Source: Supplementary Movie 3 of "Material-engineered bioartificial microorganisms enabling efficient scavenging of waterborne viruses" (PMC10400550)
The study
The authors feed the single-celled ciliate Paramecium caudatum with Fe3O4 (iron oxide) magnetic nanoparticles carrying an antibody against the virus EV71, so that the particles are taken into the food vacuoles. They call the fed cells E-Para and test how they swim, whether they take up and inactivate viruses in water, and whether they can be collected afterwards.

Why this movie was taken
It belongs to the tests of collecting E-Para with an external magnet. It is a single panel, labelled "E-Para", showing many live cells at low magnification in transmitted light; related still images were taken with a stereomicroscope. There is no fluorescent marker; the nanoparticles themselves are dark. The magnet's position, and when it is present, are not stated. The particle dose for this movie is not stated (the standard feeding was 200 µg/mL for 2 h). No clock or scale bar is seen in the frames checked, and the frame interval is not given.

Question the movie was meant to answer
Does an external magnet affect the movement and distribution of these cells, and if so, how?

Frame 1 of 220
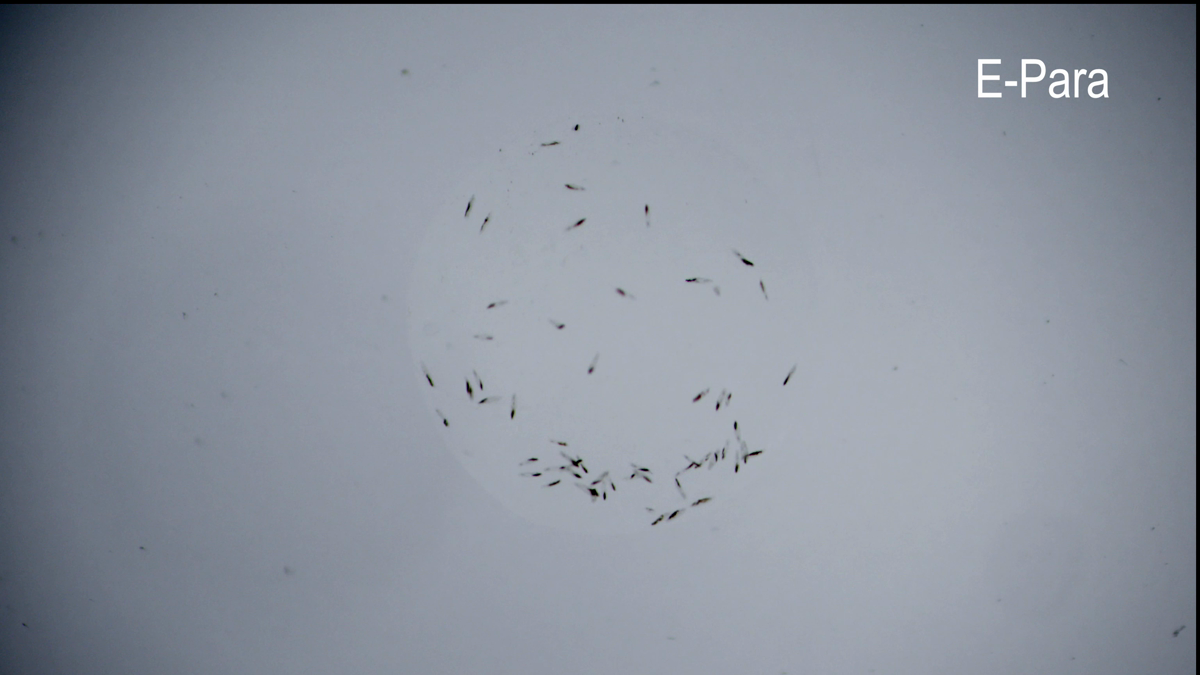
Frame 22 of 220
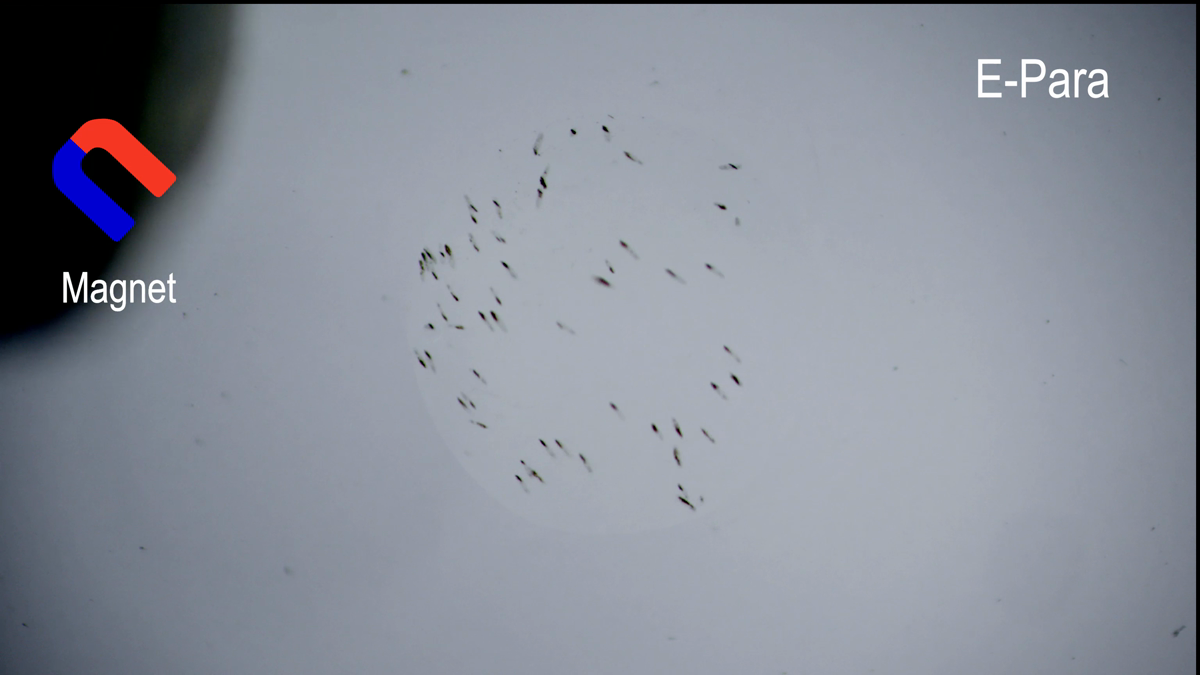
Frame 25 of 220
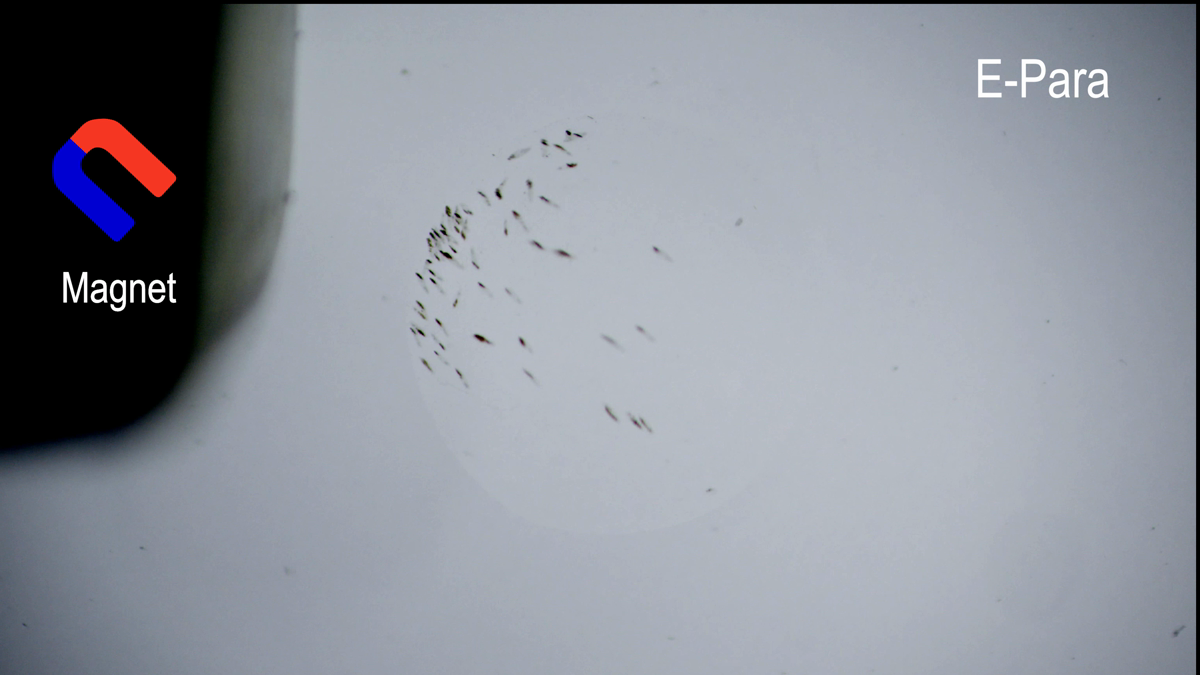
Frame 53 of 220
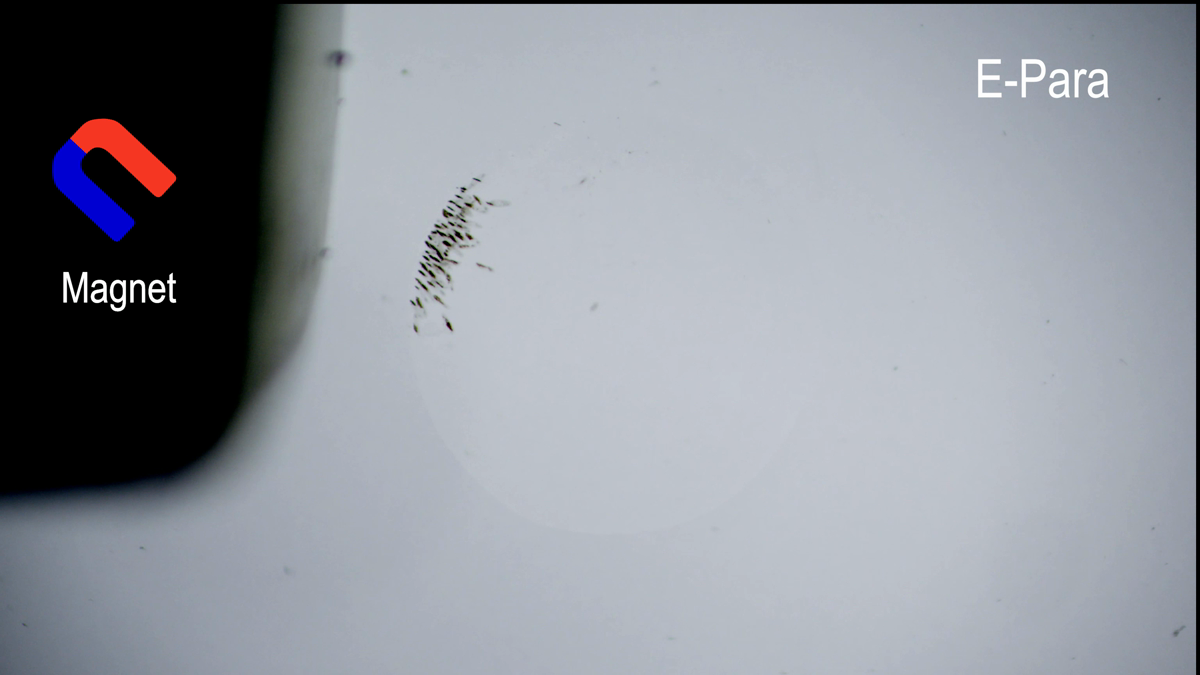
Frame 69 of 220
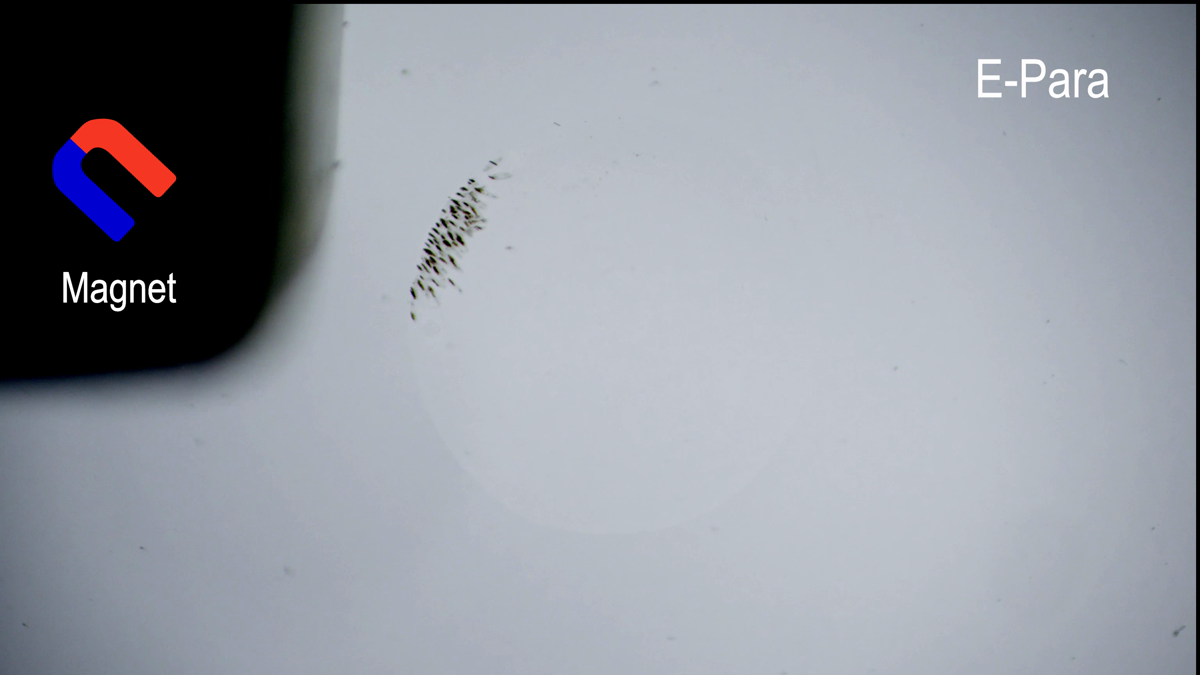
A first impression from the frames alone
Cells align along one axis but keep swimming both ways along it, before any net pull. Seen: at about frames 12–13 most cells swing onto one diagonal, and until about frame 19 they travel in both directions along it with almost no common drift. The magnet enters only at frame 21. Known: torque on an elongated magnetisable cargo depends on field strength, whereas pull needs a gradient, so torque can reach farther. Inference: the cargo behaves as an induced dipole with a long axis (vacuoles in a row, or chains of particles), giving alignment without a preferred direction. This would be a steering regime separate from the collecting regime. The unseen magnet's position is not known.

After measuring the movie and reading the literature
Magnet turns iron-fed paramecia before pulling them
In one drop, as a magnet neared, iron-fed paramecia first lined up along one axis and kept swimming, and moments later about half of the tracked cells that had been moving away were instead moving towards the magnet with their iron-loaded end still facing it.

What cannot be tested comes first. The magnet is out of view in the key frames, the field was never measured or reversed, and no unfed cells were filmed with a magnet. The cause is inferred.

What is seen: paramecia that have eaten iron oxide line up before they are collected. Order of body axes steps from 0.26 to 0.61 between frames 12 and 13 and stays near 0.7, against 0.12 for random axes. A method without cell outlines shows the same step, and brightness is flat. The axis points to the corner the magnet enters at frame 20. In frames 14-18 cells step both ways in nearly equal numbers (20 and 20 at frame 17); in frames 20-22 most go to the magnet. A weaker drift the same way at frames 6-9, before alignment, is a caution. In the second approach order again rises first (frame 108) and motion reverses at 111-112, but there the cells, just released, swim mostly one way. So alignment before pull holds in 2 of 2 approaches of one movie, two-way swimming in 1 of 2. The two magnet-free movies show no excess order.

A further point came from tracking. The dark, iron-filled end trails in 61 of 80 magnet-free tracks, so it is probably the rear. Of 35 cells that first moved away, 18 later moved towards the magnet with the dark end still facing it; others stopped (7) or still moved away (4), and the rest were ambiguous or of other polarity. Of 20 that reversed, 18 kept the dark side. Drag and reversed cilia cannot be told apart.

Torque acting before pull is the best explanation. Whether the moment is induced or permanent remains open. Superparamagnetic loops favour induced. My test of turning to the nearest end gave 15 of 21 and 26 of 28, but magnet-free frames gave 10 of 16 and 16 of 18, and some tracks turned more than 90 deg, so it decides nothing. The reader's two regimes are an order of events, not a measured dependence on field and gradient.

The source paper draws parallel recovered cells (Fig. 1d) and shows collection (Fig. 5), but not this sequence; Supplementary Fig. 18 adds magnetometry and recovery only. The nearest paper, on Tetrahymena fed magnetic bacteria, reports two-way swimming along the field with permanent moments; magnetite-fed Paramecium has been collected before. What is left is the timing and the iron-end-first reversal. Reversing a uniform field would decide the mechanism.

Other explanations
1. Permanent moments, random or shared sign. For: gives two-way swimming; some turns over 90 deg. Against: loops. A shared sign would also give approach 2. About 25-30%; not excluded.
2. Gradient torque on an off-centre load. Predicts dark ends to the magnet. Dark-pole polarity only 0.16-0.26 in frames 13-20, but 0.4-0.8 once collecting and 0.55-0.63 in approach 2 from frame 108. In approach 2 it is confounded with the cells already facing away. Not main in approach 1 (about 10%), possible in 2.
3. Flow. Against: opposite directions at normal speed; immobile dark object at the drop's top stays put. Under 3%.
4. Light or shadow. Brightness flat before frame 20. Under 3%.
5. Chance or collective swimming. Order above all 200,000 random draws. But cells swimming away together alone reach 0.3-0.5 (frames 94-106), so approach 2's start is partly collective. Under 3% for approach 1.
6. Ciliary reversal instead of drag in the later phase. Not excluded: added speed is unequal between polarity groups.

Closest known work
Nearest: PMC10464679 (opened, passages). Tetrahymena that ate magnetotactic bacteria gathers at the drop edge beside a magnet, moves along the field with no apparent difference between north- and south-seeking numbers, and turns 180 deg on field reversal. Same: axial alignment with two-way swimming, and collection, in an iron-fed ciliate. Differs: permanent magnetosomes. It cites Uronema marinum (Monteil 2018, not opened).
PMC5866280 (opened, passages): magnetite-fed Paramecium caudatum drawn to the drop edge and held; slower when the magnet is farther. Same cell and set-up; no alignment in passages read.
PMC7435244 (opened): coated Chlamydomonas; passages on light steering; not close.
Left as new: timing of order before pull with synthetic superparamagnetic cargo, and iron-end-first reversal in 18 of 35 tracks. Other artificial magnetotaxis work recalled from memory was not found in the search, so priority is not established.

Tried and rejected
Shadow or exposure as trigger (flat). Elongation or segmentation bias (structure tensor agrees). Pale tail as motion ghost: the pale end leads in 61 of 80 magnet-free tracks, so it is a body end. Nearest-end turning as proof of an induced dipole: rejected, since magnet-free controls score 10 of 16 and 16 of 18 and the linked version is biased. '34 of 34 kept the dark end' as a reversal count: replaced by the per-track count. Duplicate frames (2 and 26 seen; others inferred) were removed before tracking. Tracking is nearest-neighbour at about half a body length per frame and breaks in crowds, so reversal counts cover only cells tracked through both windows. Frame interval unknown.

